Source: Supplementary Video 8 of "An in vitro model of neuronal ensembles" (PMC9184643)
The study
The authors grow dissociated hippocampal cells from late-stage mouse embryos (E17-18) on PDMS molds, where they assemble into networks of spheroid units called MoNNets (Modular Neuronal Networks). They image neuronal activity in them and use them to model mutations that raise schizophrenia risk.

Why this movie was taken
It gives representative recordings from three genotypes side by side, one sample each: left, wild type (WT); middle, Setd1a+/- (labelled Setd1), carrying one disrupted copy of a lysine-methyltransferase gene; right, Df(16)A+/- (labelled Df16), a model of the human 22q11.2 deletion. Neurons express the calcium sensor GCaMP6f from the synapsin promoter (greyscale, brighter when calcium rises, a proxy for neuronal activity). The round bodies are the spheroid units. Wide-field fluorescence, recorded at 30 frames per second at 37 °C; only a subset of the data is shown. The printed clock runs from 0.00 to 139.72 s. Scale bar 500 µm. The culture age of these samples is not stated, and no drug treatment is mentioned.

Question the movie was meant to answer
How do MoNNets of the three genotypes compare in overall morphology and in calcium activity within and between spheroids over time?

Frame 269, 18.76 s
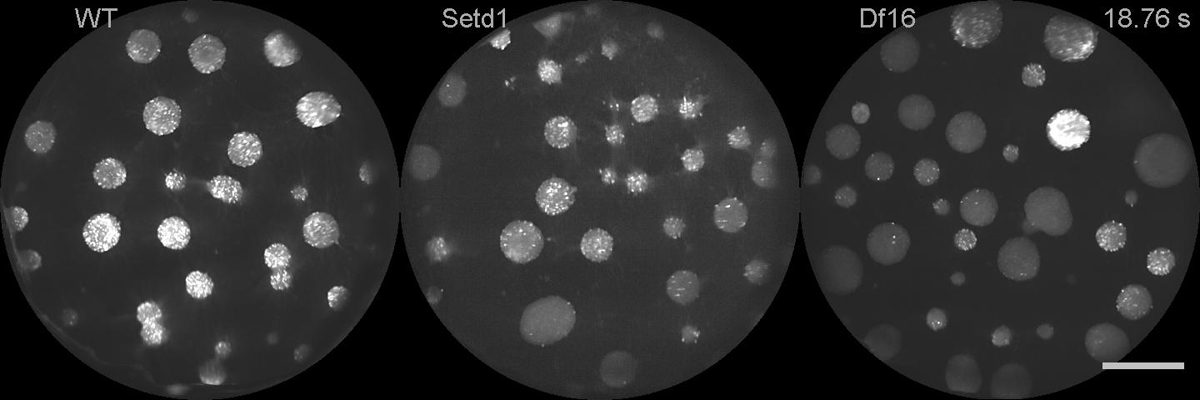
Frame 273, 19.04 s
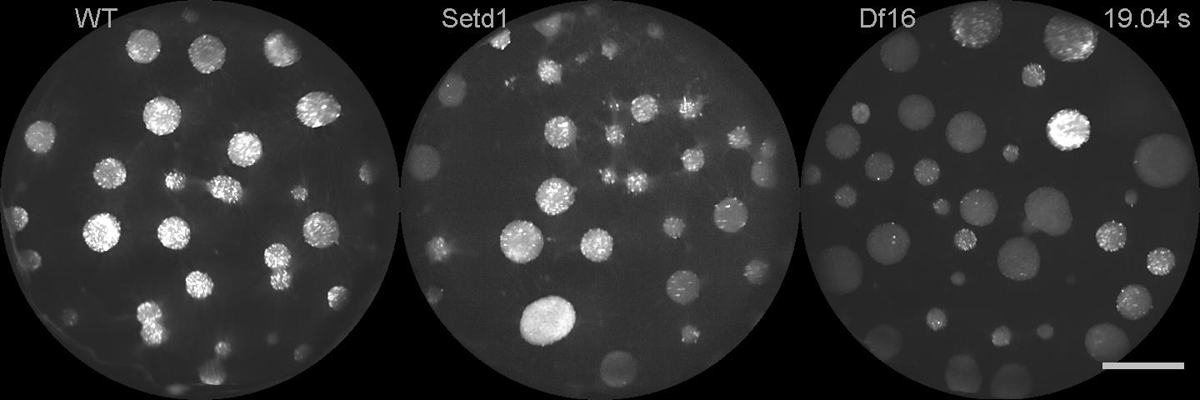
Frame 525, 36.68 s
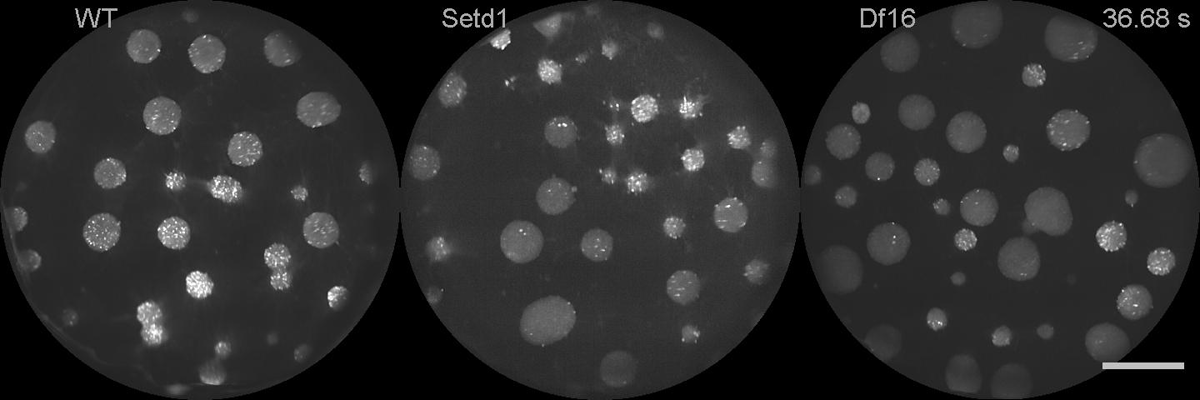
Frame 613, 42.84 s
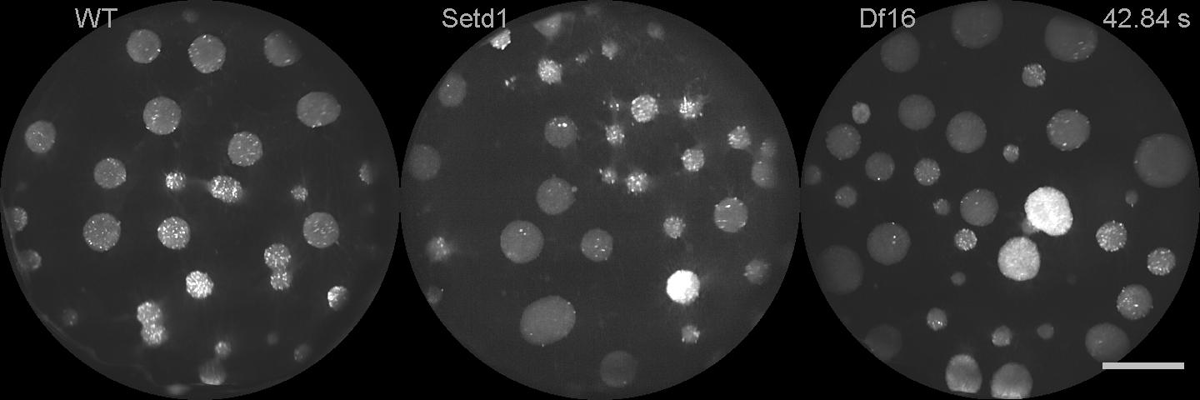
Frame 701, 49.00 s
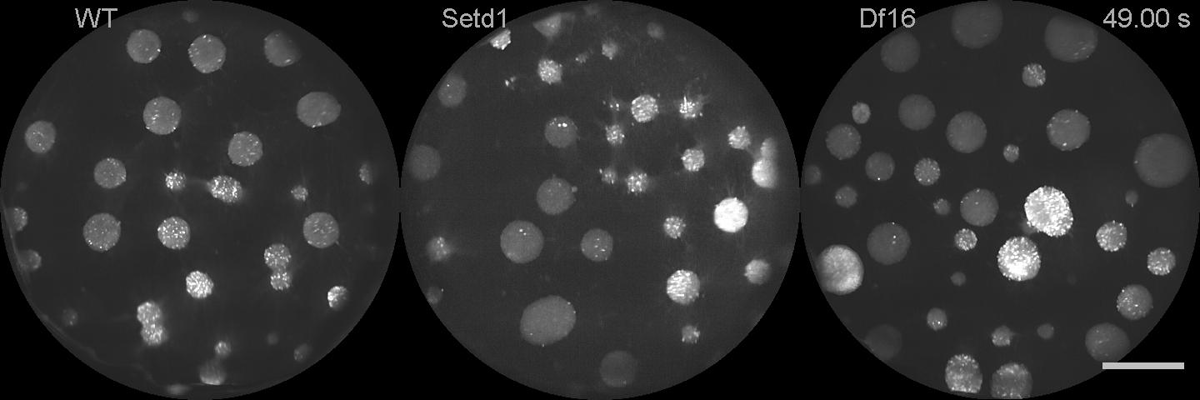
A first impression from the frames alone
Setd1 groups end their bursts together, straight after a last joint flare. Group members share a last flare at about 22.7, 35.0, 64.4 and 115.1 s, and most then fall to near baseline within a few seconds, even though some joined the event many seconds apart (one unit near 0.8-0.9 mm from others). The oval lagged in the first event. Independent fatigue should give staggered ends tied to each unit's own onset, as in Df16 where the lobed unit and its partner stop separately. Inference: termination is a network property, with a strong final volley pushing all members into depression or after-hyperpolarization together, or loss of one driver stopping the rest. The background does not describe shared termination.

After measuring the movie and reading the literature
Neuron clusters join one by one, stop together
In two of four group bursts in one culture carrying a schizophrenia-risk mutation, linked balls of neurons joined 10 to 12 seconds apart, yet 11 of 12 participating units stopped within about 0.6 seconds of their group, much as many seizures end.

The test that would matter most, repetition in other cultures, mostly failed. With automatically detected bursts, endings of units that started more than 3 s apart were no more aligned than shuffled durations predict in Video 2 Phase I (17 of 169 pairs) and in both Video 4 cultures (9 of 71 and 2 of 20). Only Video 5 before bicuculline exceeded chance (15 of 104, p=0.0035), and loosely. By-eye examples in Videos 2 and 4 therefore do not count. Silencing a unit, recording it electrically, or resolving which unit leads could not be done.

Within the Setd1 culture the pattern is real but narrower than claimed. Units fire long bursts: abrupt onset, decline, shared volleys, silence. In event 1, onsets spread from 8.7 to 19.0 s and 5 of 5 units half-decayed at 23.5-24.1 s. In event 4, onsets spread from 88.8 to 101.1 s and 6 of 7 half-decayed at 115.6-115.9 s; the seventh faded about 3 s sooner. In event 2 both units also started together. In event 3 the one early starter had faded before the joint flare. So 2 of 4 events support the claim.

Automatic pairing gives 12 of 26 staggered pairs ending within 1 s, against 4% by shuffle, although the median end difference of those pairs is 4.5 s. WT shows 4 of 10 (p=0.03) and Df16 1 of 28, at chance. One culture per genotype and non-independent pairs forbid a genotype claim. Background and inactive units are flat at the first flare, arguing against a lighting artefact.

Is ending set by the group? For five units active in both events, the other members' end predicted a unit's end better than its own earlier or later duration in 10 of 10 predictions (median error 0.2 against 9.7 s). Only three units discriminate strongly, one of them through a re-ignited burst, and the groups were chosen by eye. Similar durations of 13-16 s explain part of the rest. The stop is local: the left pair ignites as the central group finishes.

The proposed cause, a strong last volley, is weak. The last flare is the largest in most units of events 2-4, but in event 1 it ranks third or fourth and the oval lacks it. Cause is untested.

I found no analysis of endings in the text or in Figs 1, 2, 5 and 7; supplementary raster images could not be displayed. The nearest paper opened, PMC5852068, describes slow recruitment with synchronous ending inside clusters of human seizures. What remains new is that pattern in two events of one undrugged spheroid culture.

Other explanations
1. Own fatigue clock with similar durations. For: most bursts last 13-16 s; two of five repeat units kept their duration; events 2 and 3 are mostly co-started; two unit-events fade early alone; Video 2 Phase I and Video 4 are at chance. Against: events 1 and 4, oval and central unit. About 0.2 as the full account of events 1 and 4.
2. A strong final volley ends the burst. For: the last flare is the largest in 2 of 2 (event 2), 3 of 4 (event 3) and 6 of 6 sharing units (event 4). Against: in event 1 it ranks third or fourth in four of five units and is absent in the fifth; volleys shrink before the end in the DIV 64 example. About 0.2.
3. One driver unit stops. Not testable here.
4. Lighting, scatter or display artefact: flat inactive units and background argue against it. About 0.02.
5. A Setd1a effect: not supported; one culture, and the WT panel also exceeds chance (4 of 10 pairs, p=0.03).

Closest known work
Nearest: PMC5852068 (opened, passages). Patient recordings and a field model: slow recruitment, synchronous ending within a cluster, asynchronous between clusters, helped by strong coupling and a last propagating discharge. Left as new: only the setting (undrugged cultured spheroids), in two events of one culture.
PMC4820627 (opened, passages): progressive spread and simultaneous stop of human seizures, attributed to a failing source. Same asymmetry, human cortex.
PMC3770920 (opened, passages): hippocampal cultures with superbursts, mean 10.5 s in controls, 36.5 s after hyaluronidase. Same time scale; no unit-by-unit endings in passages read.
PMC10534818 (opened, passages): synchronous bursts in 3D neuron clusters; no staggered-start/common-end comparison in passages read.
PMC7089769 (abstract only): model with tonic-clonic transition and slowing before the end.

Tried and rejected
General repeat across movies: at chance in Video 2 Phase I and both Video 4 cultures. Final flare always largest: rejected by event 1. Flare size set by the preceding interval: not shown (rho 0.22, p=0.33, 21 intervals). Setd1a specificity: unsupported. Universal membership: rejected; one event-3 unit and one event-4 unit fade early. Leader unit: not resolvable at 0.28 s. Silencing and electrical recording: cannot be run.

